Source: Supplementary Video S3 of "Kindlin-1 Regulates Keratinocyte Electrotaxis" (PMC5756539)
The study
The authors apply direct-current electric fields of physiological strength (up to 200 mV/mm) to cultured human keratinocytes and test what kindlin-1, a focal adhesion protein that binds integrins, does in their response. Kindler syndrome (KS) is caused by mutations in its gene, FERMT1.

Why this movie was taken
To compare protrusions of four cell types in the same field, 200 mV/mm. Four stacked panels, top to bottom: NHK, immortalized normal human keratinocytes; KS, keratinocytes from a patient with FERMT1 mutations; KS_WT, KS cells expressing wild-type kindlin-1–mCherry; KS_MT, KS cells expressing kindlin-1–mCherry with the W612A mutation, which blocks binding to integrin β1. Images are greyscale, apparently transmitted light (exact mode not stated); no fluorescence is shown. The field is horizontal, cathode (−) left, anode (+) right. White arrowheads, added by the authors, mark pseudopods. Black areas at right are empty. Printed clock: 0 to 60 min; frame interval not stated. No scale bar visible.

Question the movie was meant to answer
Where do protrusions form, what shape are they and how long do they last in each cell type during field exposure, and how do the cells move?

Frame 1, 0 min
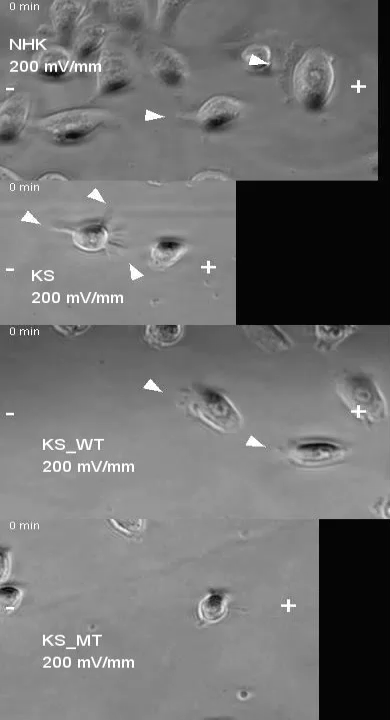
Keratinocytes crawl by pushing out actin-driven protrusions and anchoring them through integrins to the matrix beneath. Kindlin-1 binds the integrin β tail and, with talin, helps switch integrins to their adhesive state, so that new protrusions grip and can bear traction. Wounded skin generates a lateral electric field, and in other studies keratinocytes migrate toward its cathode. This experiment asks whether kindlin-1, and specifically its binding to integrin β1, is needed to place and stabilize protrusions in such a field.

At the start, the cells already differ in how they adhere. Normal keratinocytes are broad and well spread; one marked cell extends a thin process toward the cathode, and a larger one carries a ruffled, sheet-like margin on that side. The KS cell has a compact, rounded body with narrow spikes pointing several ways, including a cluster on its anodal side, as expected if protrusions form without firm anchorage, though some may be retraction fibres. Cells given wild-type kindlin-1 are spread and elongated, with marked cathodal protrusions. The W612A cell is small and round, with only faint, thin processes, resembling KS. The dark-and-bright shading across cell bodies is optical relief, not polarity. One frame cannot show whether any protrusion is a response to the field.

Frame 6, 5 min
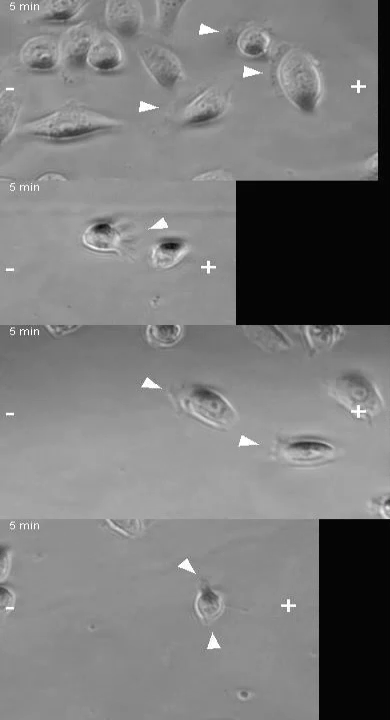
Within five minutes, the cells with working kindlin-1 keep their protrusions facing the cathode and begin to follow them, while the other two types do not. Two marked normal keratinocytes shift slightly cathodally: the large one keeps its ruffled margin on that side, and the other's narrow process gives way to a broader, faint sheet. The small rounded cell now also has a cathodal ruffle. Both marked KS_WT cells keep their cathodal protrusions and edge the same way, probably because integrin adhesions hold the new actin long enough to pull against.

The KS cell has lost its long cathodal process and its marked side process, and its body has moved toward the anode behind a fan of spikes. Because these spikes now reach beyond their earlier position, that cluster is probably protrusive rather than retraction fibres. The W612A cell extends processes from opposite sides, roughly across the field, and barely moves. One interval cannot separate a field response from spontaneous crawling.

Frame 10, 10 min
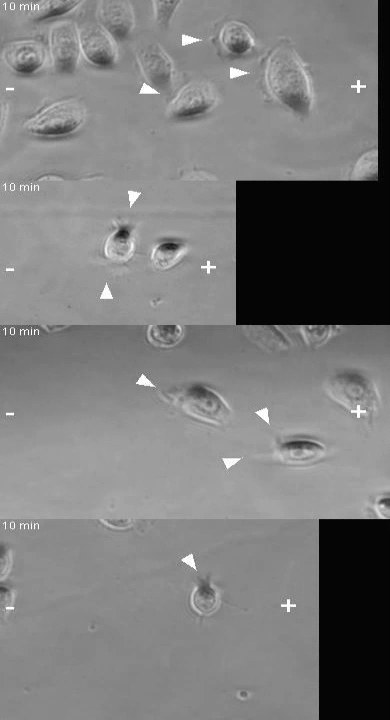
Cells with working kindlin-1 are now completing the crawling cycle toward the cathode, holding the front and releasing the rear. All three marked normal keratinocytes advance that way, the small rounded one farthest, with ruffles still on their leading margins. An unmarked spindle-shaped neighbour pulls in its long anodal tail while its cathodal end stays put, so its front adhesions probably outlast those at the rear. Both KS_WT cells also edge cathodally; the lower one extends a long, thin process ahead and has a second at its cathodal shoulder.

The KS cell instead replaces its protrusions. Its body shifts anodally into the space its spikes occupied, the fan disappears, and new processes form on opposite sides across the field. The spikes may have briefly supported traction, but they did not establish a lasting front. The W612A cell loses one of its two marked processes, rounds up and barely moves; the other persists as a short tuft, so its protrusions are not all short-lived.

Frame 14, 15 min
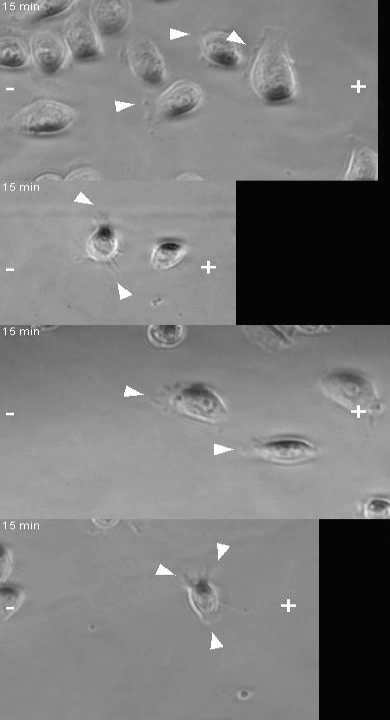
Cells with working kindlin-1 keep advancing toward the cathode, now reshaping their fronts as they go. Most normal keratinocytes in view shift that way while a speck on the substrate stays put, so this is crawling rather than drift. The small rounded cell flattens and elongates, and another marked cell carries a broad, faint ruffled sheet ahead of its body. The large cell also advances, but its main sheet now extends mostly across the field, so cathodal bias does not fix every protrusion's direction. The lower KS_WT cell brings its body up behind its long process, whose tip also gains ground, so protrusion and body advance are roughly matched over this step. Its shoulder process persists and travels forward with the cell, probably because the front that carries it is renewed as the body moves.

The KS cell reverses and moves cathodally while its neighbour stays put, so it can crawl without holding a direction. Its anodal-side spikes lie over ground the body has just left and could be retraction fibres. The W612A cell elongates across the field with three marked processes but scarcely moves, probably because they generate little coordinated traction.

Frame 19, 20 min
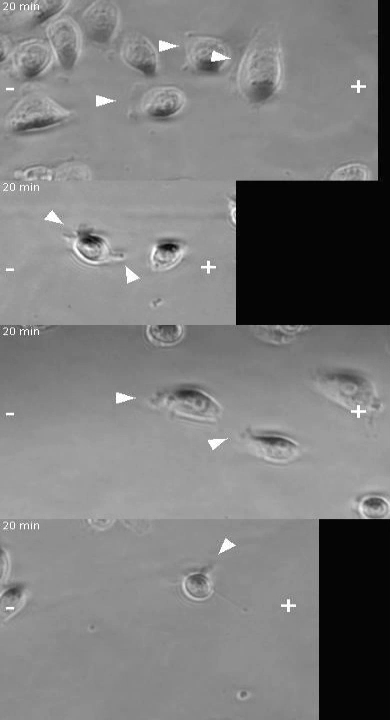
Cells with working kindlin-1 now complete another crawling step, keeping a cathodal front while the body and rear catch up. The normal keratinocyte with the ruffled cathodal sheet moves by about a third of its body length and still carries the sheet ahead of it. The small one broadens behind a new thin cathodal sheet. The large one advances with its crosswise sheet still spread, so it is being carried sideways to its long axis rather than turning to follow that extension. The lower KS_WT cell draws its rear and body forward while its leading end barely moves, shortening its long process, as expected if front adhesions bear traction.

The KS cell moves cathodally again but swaps its radial spikes for a short cathodal process and a thicker anodal one, which may be a trailing tail or a new protrusion. It can therefore travel cathodally without a stable front. The W612A cell rounds up again, keeping one marked tuft, and shifts by about a third of its diameter, mainly across the field toward its tuft side. A fine anodal-side fibre, present from the start, stretches back to a tip that has not moved, so at least one attachment is firm even though the cell cannot stay spread.

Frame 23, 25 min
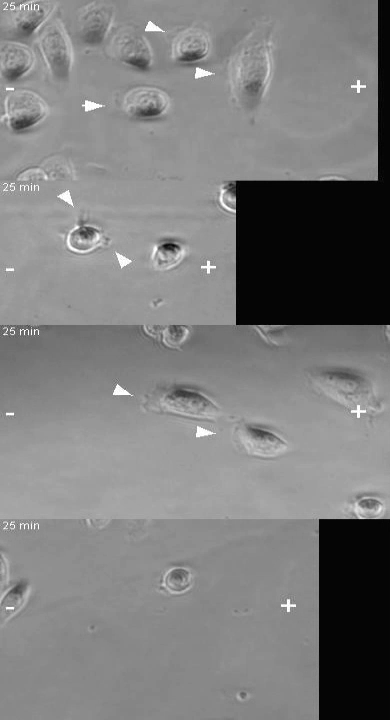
Cells with working kindlin-1 keep crawling toward the cathode. The normal keratinocyte with the ruffled sheet advances again, but its body catches up and only a narrow fringe remains ahead: traction is consuming the protrusion faster than actin renews it. An unmarked neighbour pulls in its pointed anodal end as it advances, releasing its rear. The large cell also shifts cathodally while stretching further across the field. Both KS_WT cells move the same way; the lower one replaces its long process with a broader cathodal margin, so its direction outlasts any single protrusion's shape.

The KS cell moves cathodally and off-axis, growing a spike cluster across the field while its cathodal process shrinks to a stub. Its anodal process shortens and follows the body, fitting a trailing tail.

The W612A cell, slow until now, shifts cathodally by over half its diameter while round. Its tuft is gone and its anodal fibre has parted from the body, leaving two small remnants on the substrate where the fibre's fixed end had been. The fibre therefore probably broke rather than peeling off, so even without kindlin-1 binding to β1 this tether held. Stationary specks exclude stage drift. Losing the tether may have let the cell slip, recoil or be carried by fluid; with only a tiny cathodal-side knob visible, this need not be active crawling.

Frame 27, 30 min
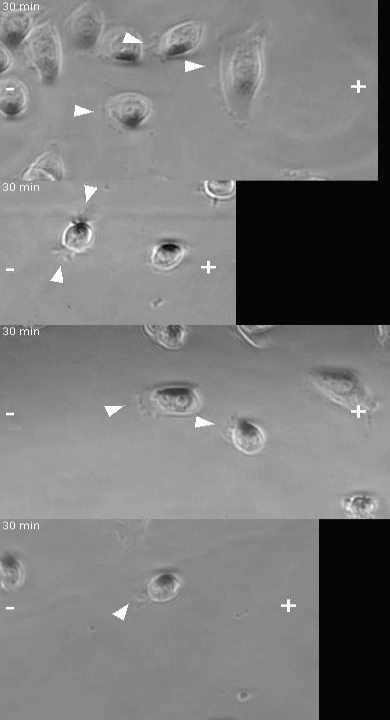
Cells with working kindlin-1 are mainly releasing their rears while their cathodal fronts hold. Both marked KS_WT cells shorten from the anodal side: the upper one loses its thin tail, and the lower one pulls in its pointed rear and rounds up, while their leading margins edge only slightly cathodally. Actomyosin contraction is probably pulling against front adhesions that outlast those behind. An unmarked KS_WT cell nearer the anode barely moves, so the response is not uniform. All three marked normal keratinocytes advance, keeping cathodal margins.

The KS cell edges cathodally as its anodal process disappears, its crosswise spikes shrink to a tuft, and a new spiky cluster forms on its cathodal flank. It is still replacing protrusions rather than maintaining one.

The W612A cell again moves cathodally by about half its diameter, now behind a process pointing along its path. This makes active crawling more likely than the slip or fluid drift I suggested earlier, so losing integrin β1 binding need not abolish cathodal movement.

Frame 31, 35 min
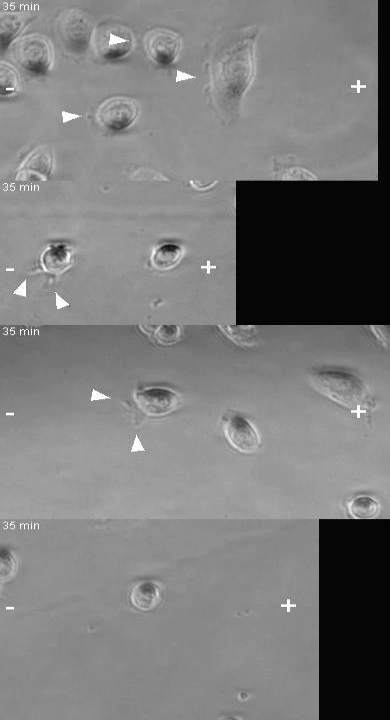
Every cell type now has at least one cell moving cathodally, so the difference lies more in how the front is built than in whether a cell can move. The marked normal keratinocytes keep advancing: the large one holds its ruffled cathodal margin, while the other two become more compact with only a slight fringe ahead. The upper KS_WT cell advances and extends two faint processes from its leading side. The lower one elongates obliquely, moves little and loses its distinct front, so restored kindlin-1 does not guarantee continuous protrusion.

The KS cell moves by about a body diameter, cathodally and across the field, onto the ground where its newest spikes had formed, while its neighbour stays put. Those spikes probably bore traction, through other integrins or residual adhesion. It already has fresh processes pointing cathodally and crosswise.

The W612A cell likewise moves over the site of its earlier process, then is round without a visible protrusion. This supports crawling, but with a front that does not last.

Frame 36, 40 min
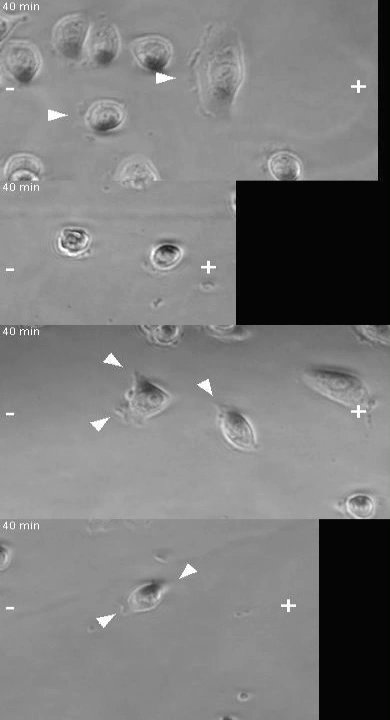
Persistence now separates the cell types again: cells with working kindlin-1 hold their cathodal course, while the KS cell abandons its own. Normal keratinocytes across the field advance together, the one with the small cathodal ruffle by about a third of its length. The large cell spreads wider as it advances, so its margin is gaining ground rather than just being used up. The upper KS_WT cell extends the processes it began earlier and spreads into a triangle, its body following slightly; the lower regrows a thin process on its cathodal side, restoring the front it had lost.

The KS cell drops both processes, rounds up with a crumpled surface and moves most of a body diameter anodally and across the field, away from both, while its neighbour and a substrate speck stay put. Those processes probably let go; whether it crawled, recoiled or rolled is unclear.

The W612A cell stretches between new processes at opposite ends without net movement, probably because their pulls oppose each other.

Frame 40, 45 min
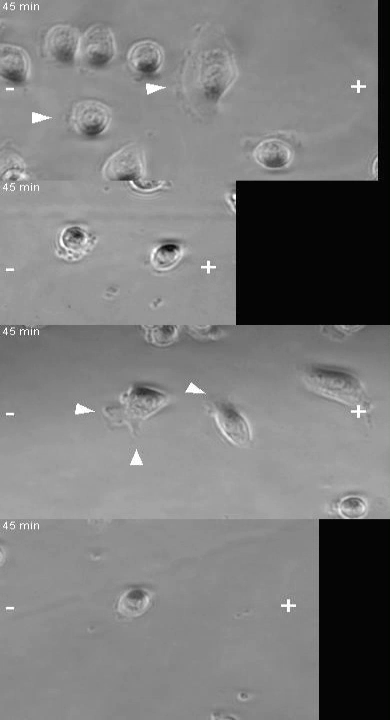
Cells with working kindlin-1 renew their cathodal fronts, whereas the KS cell now probably blebs instead of building an anchored front. Normal keratinocytes keep advancing. The marked one that carried the ruffled sheet moves by about a third of its diameter, and the large cell follows a broad, thin cathodal sheet. The upper KS_WT cell withdraws one process and expands the other into a ruffled cathodal lobe, with a new spike across the field. Its body barely moves, so protrusion runs ahead of traction. The lower KS_WT cell follows its cathodal process slightly.

The KS cell stays put, surrounded on its anodal and crosswise sides by small round bulges. These suggest contractile pressure pushing out weakly supported membrane, perhaps explaining the earlier crumpling, though cell stress is possible.

The W612A cell loses both processes, rounds up and shifts cathodally by about a third of its length. Its anodal attachment probably let go first, ending the opposing pull. A loose particle nearby may also have drifted cathodally by nearly two cell diameters, so fluid drag could contribute.

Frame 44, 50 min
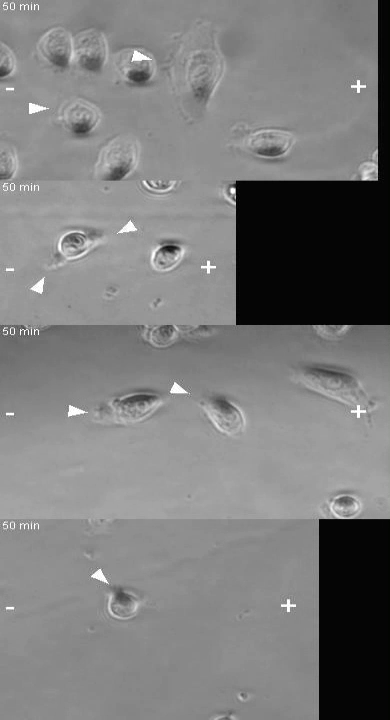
The blebbing KS cell recovers rather than dying: its bulges vanish and it regrows two processes, one toward the anode and one toward the cathode and across the field. Membrane blebs can be drawn back once the actin cortex reforms beneath them, so I favour transient contractile imbalance over terminal stress. With processes pulling from opposite sides, the body shifts only slightly across the field, still without a single front.

Cells expressing wild-type kindlin-1 convert protrusion into movement. The upper KS_WT cell absorbs its crosswise spike, elongates along the field and brings its body up behind its advancing cathodal lobe, completing the step begun earlier. The lower one draws in its rear, and the formerly sluggish unmarked cell stretches cathodally while its anodal tail stays attached. Normal keratinocytes keep advancing, and the one nearest the anode elongates behind a ruffled cathodal front.

The W612A cell moves cathodally by about a third of its diameter, with a short oblique process ahead and a faint anodal fibre. A loose particle again drifts that way while other specks stay put, so fluid drag remains possible.

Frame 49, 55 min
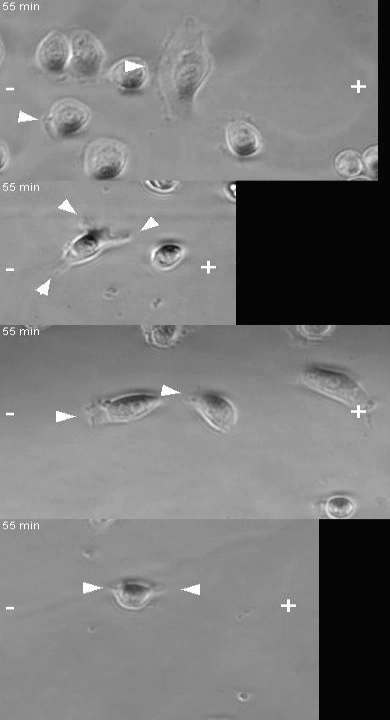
Cells without working kindlin-1 are again pulled between competing processes. The KS cell lengthens its anodal process, adds a spiky one across the field and keeps its cathodal process; its body shifts slightly anodally while its neighbour stays put. The W612A cell loses its round shape, extends processes toward both poles and moves anodally and across the field by about a third of its diameter. This reversal, with specks and the nearby loose particle now still, opposes the particle's earlier cathodal drift, so attachment and contraction probably drove this step, though the cathodal steps remain ambiguous.

Normal keratinocytes continue cathodally: the one that had elongated behind its ruffled front rounds up by pulling in its rear while its front holds, and the marked one that carried the ruffled sheet enlarges its cathodal ruffle. The upper KS_WT cell widens its cathodal lobe and its body follows, and the lower advances behind its process. Their unmarked neighbour pulls its cathodal edge back slightly, by about a tenth of its length, but stays stretched while its anodal tail remains attached, so rear release probably limits it.

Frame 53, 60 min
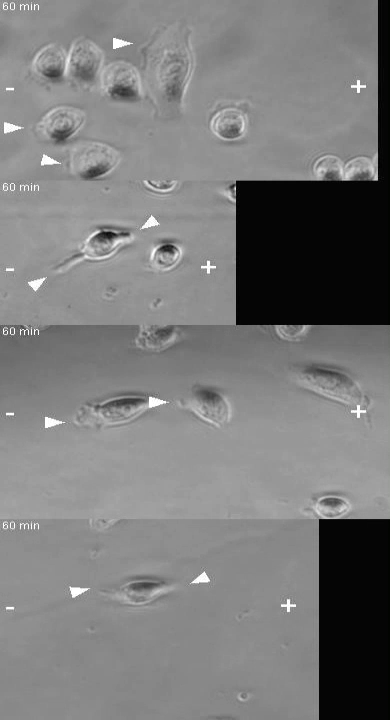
Over the last interval, the two cell types lacking working kindlin-1 again travel toward the anode. The KS cell loses its crosswise spikes and draws its body by over a third of its length up to the anodal process, whose tip barely moves. Its cathodal process keeps its tip in place and is stretched into a long tail, turning from a possible front into a rear. Both ends therefore grip to some extent, so KS processes can bear traction, but the winning side keeps changing. The W612A cell flattens into a spindle, extends processes toward both poles and shifts anodally by about a third of its diameter while specks stay fixed, again arguing for active movement.

Normal keratinocytes still advance cathodally, and a newly marked one carries a thin cathodal fringe. The isolated cell that has just rounded up also moves across the field, with a crosswise ruffle. The upper KS_WT cell brings its body further along behind its lobe, while the lower one edges forward and their unmarked neighbour stays tethered by its tail. Across the hour, working kindlin-1 goes with sustained cathodal fronts, probably through integrin β1 binding, though KS and W612A rest on one tracked cell each.

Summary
Keratinocytes crawl by extending actin-driven protrusions, anchoring them through integrins and releasing the rear. Kindlin-1 helps integrins grip. From 5 min onward, normal keratinocytes (NHK) moved steadily toward the cathode; individual sheets came and went, but a cathodal margin was usually rebuilt, and the marked cells covered about three of their own widths or slightly more in the hour. The two marked KS cells given wild-type kindlin-1 (KS_WT) did likewise over about two-thirds of that distance, alternating protrusion (40–45 min) with rear release or body advance (30, 50–60 min). An unmarked KS_WT cell mainly stretched cathodally, lengthening by almost half without freeing its anodal tail.

The KS cell kept replacing spikes on different sides. It moved anodally at 5–10 min, mainly cathodally until 35 min, probably blebbed at 45 min, then followed an anodal process at 60 min, ending near where it began. The W612A cell moved slowly, more across the field than along it, until 20 min. It broke away from a fixed anodal fibre by 25 min, travelled cathodally while mostly round until 50 min, then stepped back anodally between opposed processes. Its net displacement was still cathodal, about two diameters. Kindlin-1 therefore probably stabilizes protrusions long enough for a front to become movement.

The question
The movie answers this partly. Normal cells make mainly cathodal ruffled sheets, and KS_WT cells make cathodal lobes and thin processes. Individual protrusions change, but fronts persist or are rebuilt (0, 15, 30, 45 and 60 min). KS and W612A cells make narrow spikes, tufts or opposed processes in many directions, often gone within 5–10 min (15, 30, 45 min), although some last longer (KS, 50–60 min; the W612A anodal fibre, 0–20 min).

NHK and the marked KS_WT cells move persistently cathodally; KS wanders, and W612A moves cathodally without a lasting front. KS and W612A each rest on one tracked cell, and the movie holds only one image every five minutes, so lifetimes remain uncertain. It has no field-free control, but in the companion Video S1 normal cells without a field wander in no shared direction, while all seven tracked at 200 mV/mm move cathodally.

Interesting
1. The W612A cell made net cathodal progress without a stable front. In companion Video S2, at least three other tracked W612A cells also moved cathodally by more than a cell diameter, while others barely moved. Direction sensing may be partly separable from kindlin-1–integrin β1 binding; W612A kindlin-1 still binds the EGF receptor and partly restores migration to EGF in other work (PMC6345584). Residual kindlin-2 may also help, as it supports adhesion in other KS cells (PMC3679067). Fluid drag remains possible. Low to moderate confidence. Track many cells with inert beads, with no field and after field reversal.

2. The KS cell produced round bulges at 45 min and regrew processes by 50 min. Weak adhesion may leave contractility unbalanced, causing reversible blebs. In companion Video S5, a normal keratinocyte in the higher dose of P5D2, an antibody against integrin β1, also shows rounded, lobed protrusions on several sides and later becomes smoother, which fits a link to weak β1 adhesion. Moderate confidence in blebbing, low in cause. Image actin and membrane rapidly, inhibit myosin II, and include a death marker.

3. The large normal cell stretched across the field while advancing broadside (15–60 min), whereas KS_WT cells often lay along it or obliquely. Rescue may restore direction without normal front width, perhaps because of kindlin-1 level or the mCherry tag. Low confidence, since other normal cells are rounder. Measure long-axis angle against kindlin-1–mCherry intensity, alongside NHK expressing the same construct.

